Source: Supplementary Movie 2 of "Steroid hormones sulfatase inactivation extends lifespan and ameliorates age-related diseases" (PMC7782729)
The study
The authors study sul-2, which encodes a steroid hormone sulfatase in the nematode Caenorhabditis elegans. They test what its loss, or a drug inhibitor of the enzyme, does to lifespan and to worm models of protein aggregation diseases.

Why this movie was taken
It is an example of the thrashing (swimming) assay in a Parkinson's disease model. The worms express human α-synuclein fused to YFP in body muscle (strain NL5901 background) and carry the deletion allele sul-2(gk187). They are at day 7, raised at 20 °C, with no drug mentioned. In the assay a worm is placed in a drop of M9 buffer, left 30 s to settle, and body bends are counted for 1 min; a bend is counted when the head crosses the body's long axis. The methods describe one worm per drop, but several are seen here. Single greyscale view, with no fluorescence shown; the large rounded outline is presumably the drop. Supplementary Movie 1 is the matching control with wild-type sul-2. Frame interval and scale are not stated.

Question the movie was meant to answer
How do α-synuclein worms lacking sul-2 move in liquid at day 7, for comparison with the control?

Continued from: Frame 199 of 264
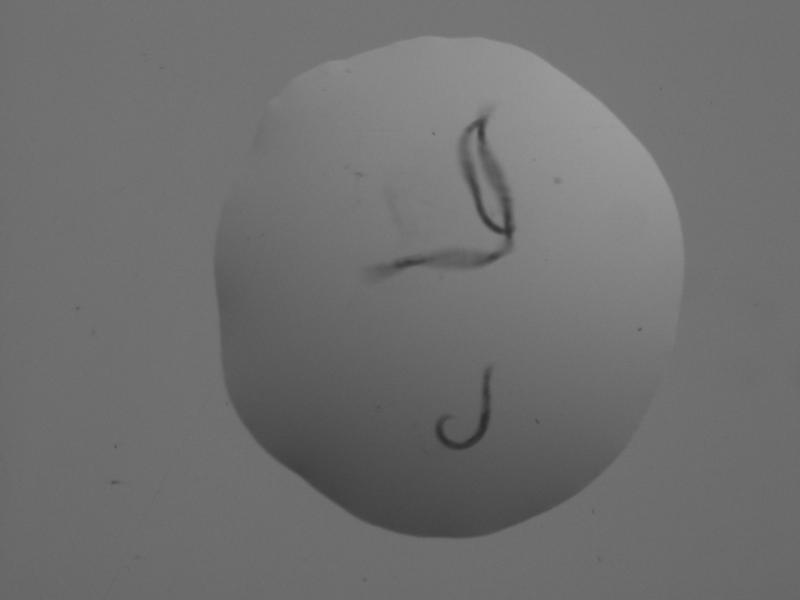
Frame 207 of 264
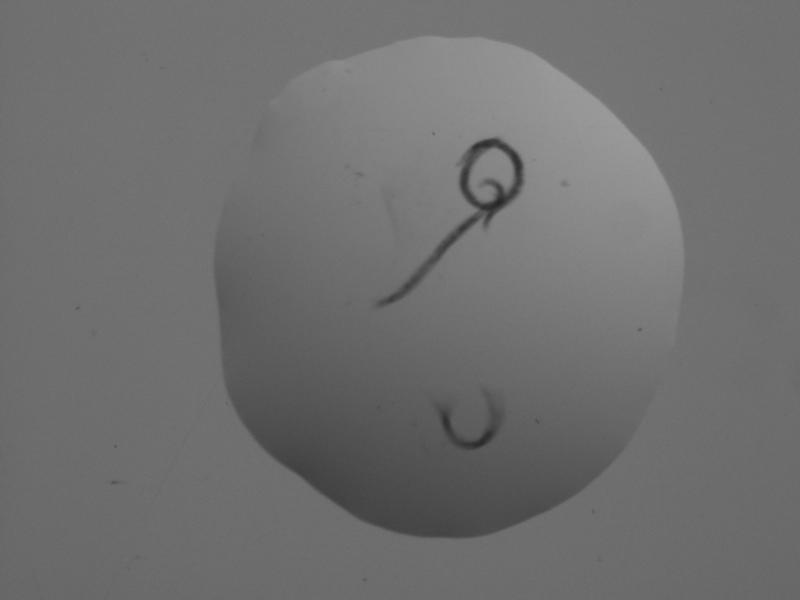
The motor circuits complete a half-stroke in the worm beside the pair and bring the lowest worm to its next release. In the first, contraction that had bent the leading end sharply moves into mid-trunk as a shallow U. The trunk then smears across and is almost straight within a few frames, so the bend is dismissed quickly along most of the body.

The lowest worm tightens its hook into a near-ring while its straight part is drawn in, then both arms smear open into a U in the last frame. It touches no neighbour, so this repeat supports an internally timed hold and release, probably prolonged one-sided motor drive.

In the pair, the facing arcs bow apart into a rounded ring while one lower end winds into a small spiral inside it. This worm probably recoils soon after its earlier release, so coiling is recurrent. Crossing bodies hide which worm owns that end, and uneven motor drive or contact remains possible.

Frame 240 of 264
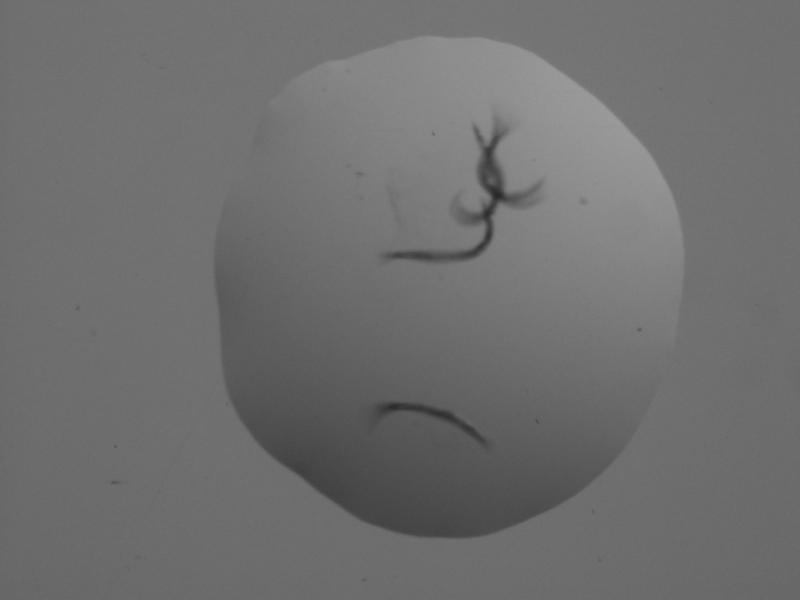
The lowest worm's motor circuit keeps switching between opposing muscle strips, but still with unequal strokes. Its U opens into a shallow opposite arch, then the presumed head hooks back and tightens into a curl that lasts about 10 frames. The trunk whips open into a second shallow opposite arch, forms another deep C on the original side within about five frames, and reaches a third opposite arch now. Both strips therefore work in every cycle, while deeper and longer drive to one side remains likely. The cycle itself varies from about 10 to 18 frames, mostly because the deep bends are held for different times.

The worm beside the pair keeps its leading end in the tangle while its visible part bends one way, then the other, about every 12–14 frames, and ends in an L. Both strips thus still act in turn despite contact.

In the pair, one worm stays bent to one side across several samples, then nearly straightens with its ends smearing. A lower end among the crossed bodies repeatedly curls and extends, so the small spiral I called recoiling is better read as a recurring end hook, possibly a head stroke, although overlap hides its owner.

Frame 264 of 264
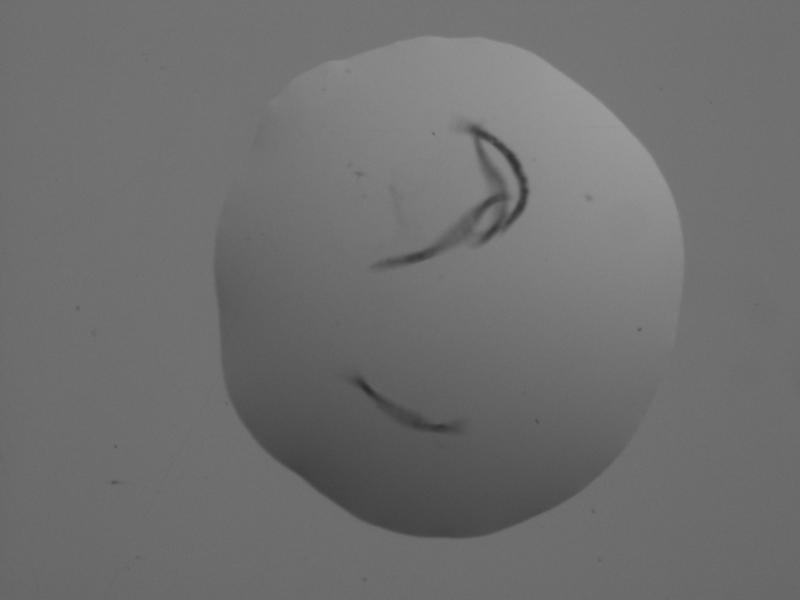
The motor circuits keep all four worms swimming to the end, with no worm becoming fixed in a bend. In the worm beside the pair, the far half swings from an L to a downward curve, returns to the L about 12 frames later, then swings down and back again. This is close to its earlier 10–11-frame rhythm, so contact at its leading end has not stopped the cycle.

The lowest worm switches from a shallow arch to a U, hooks its presumed head, forms an opposite arch and finally reverses again. Both muscle strips still work, but the deeper hook fits unequal drive.

In the pair, a ring opens within four frames into aligned, nearly straight trunks; one worm ends in a smooth C while its partner probably bends the opposite way.

Day 7 α-synuclein worms lacking SUL-2 therefore retain sustained, though uneven, thrashing. Whether this is better than the control, or reflects fewer aggregates or altered neural signalling, cannot be judged here.

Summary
Motor neurons in each worm alternately contract dorsal and ventral body wall muscle, sending bends along the trunk. Four day 7 worms swim this way throughout frames 1–264, although their muscle expresses α-synuclein–YFP and they lack SUL-2. By frame 34 the worm below the pair has already bent to both sides three times, and one tight loop has opened. The initially isolated worm starts slowly: it hooks to one side twice about 20 frames apart, then to the opposite side by frames 50–60, and quickens to about 12 frames per bend by frames 70–94. Its bends pass from the presumed head into the trunk (64–74), and by frames 104–107 it alternates sides. The worm below the pair, later the lowest, curls almost into a ring by frame 139 and releases it within about three frames. From frame 113 to 256 it averages about 18 frames per full cycle, because deep bends to one side are held; the worm beside the pair returns about every 10–14 frames from frame 170. The pair cross repeatedly, making and releasing curls, and slow briefly before frame 159. All four are still bending at frame 264.

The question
Α-Synuclein worms lacking *sul-2* keep thrashing at day 7: bends travel along the body (64–74), both muscle strips take turns (1–34, 104, 123–130, 190), and deep curls are released (130, 159, 199). Strokes are uneven, with slow build-up, unequal sides and occasional pauses. In the matching control (Supplementary Movie 1), the best-traced worm alternates sides regularly but takes about 27 frames per cycle, against about 18 for the lowest worm here. Its neighbour coils at one end for more than 20 frames, and an overlapping pair barely changes posture for about 40. If the two movies share a frame interval, which is not stated, these mutants therefore beat faster and pause less. This agrees with improved movement but cannot prove it: each movie shows four worms, few can be traced, crossing bodies hide some head strokes, and bends per minute cannot be given. This unlabelled view does not show aggregation.

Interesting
First, several worms tighten a bend slowly and release it fast (130, 139–159, 207). This could mean prolonged motor drive before the opposing side takes over. The control worm that could be traced also holds its bends, so this need not come from losing *sul-2*. In other work, impaired GABA transmission lowers swimming frequency (PMC7986531), so timing of the switch is a plausible target. The pattern is moderately certain, its cause is not, and blended exposures blur the timing. High-speed curvature tracking with muscle calcium imaging, in all four combinations of α-synuclein and *sul-2* genotype, would test it.

Second, the lowest worm repeatedly bends deeper to one side (119–159, 190, 240), to about 220° over the head half against less than 100° on the other, even without contact. Uneven neural drive, uneven muscle damage from α-synuclein, or age alone could explain this; asymmetry and curling rise with age in wild-type swimmers (PMC4102393). Confidence is moderate for this worm and low for the strain. Identifying dorsal and ventral sides, measuring curvature in many single worms with age-matched controls and mapping YFP inclusions per muscle strip would separate these.

Third, the worm touching the pair keeps a cycle of about 12 frames (240–264), close to its earlier rhythm, so its rhythm may resist touch. Confidence is low. Comparing isolated and paired worms, including touch-insensitive *mec-4* mutants, would test this.

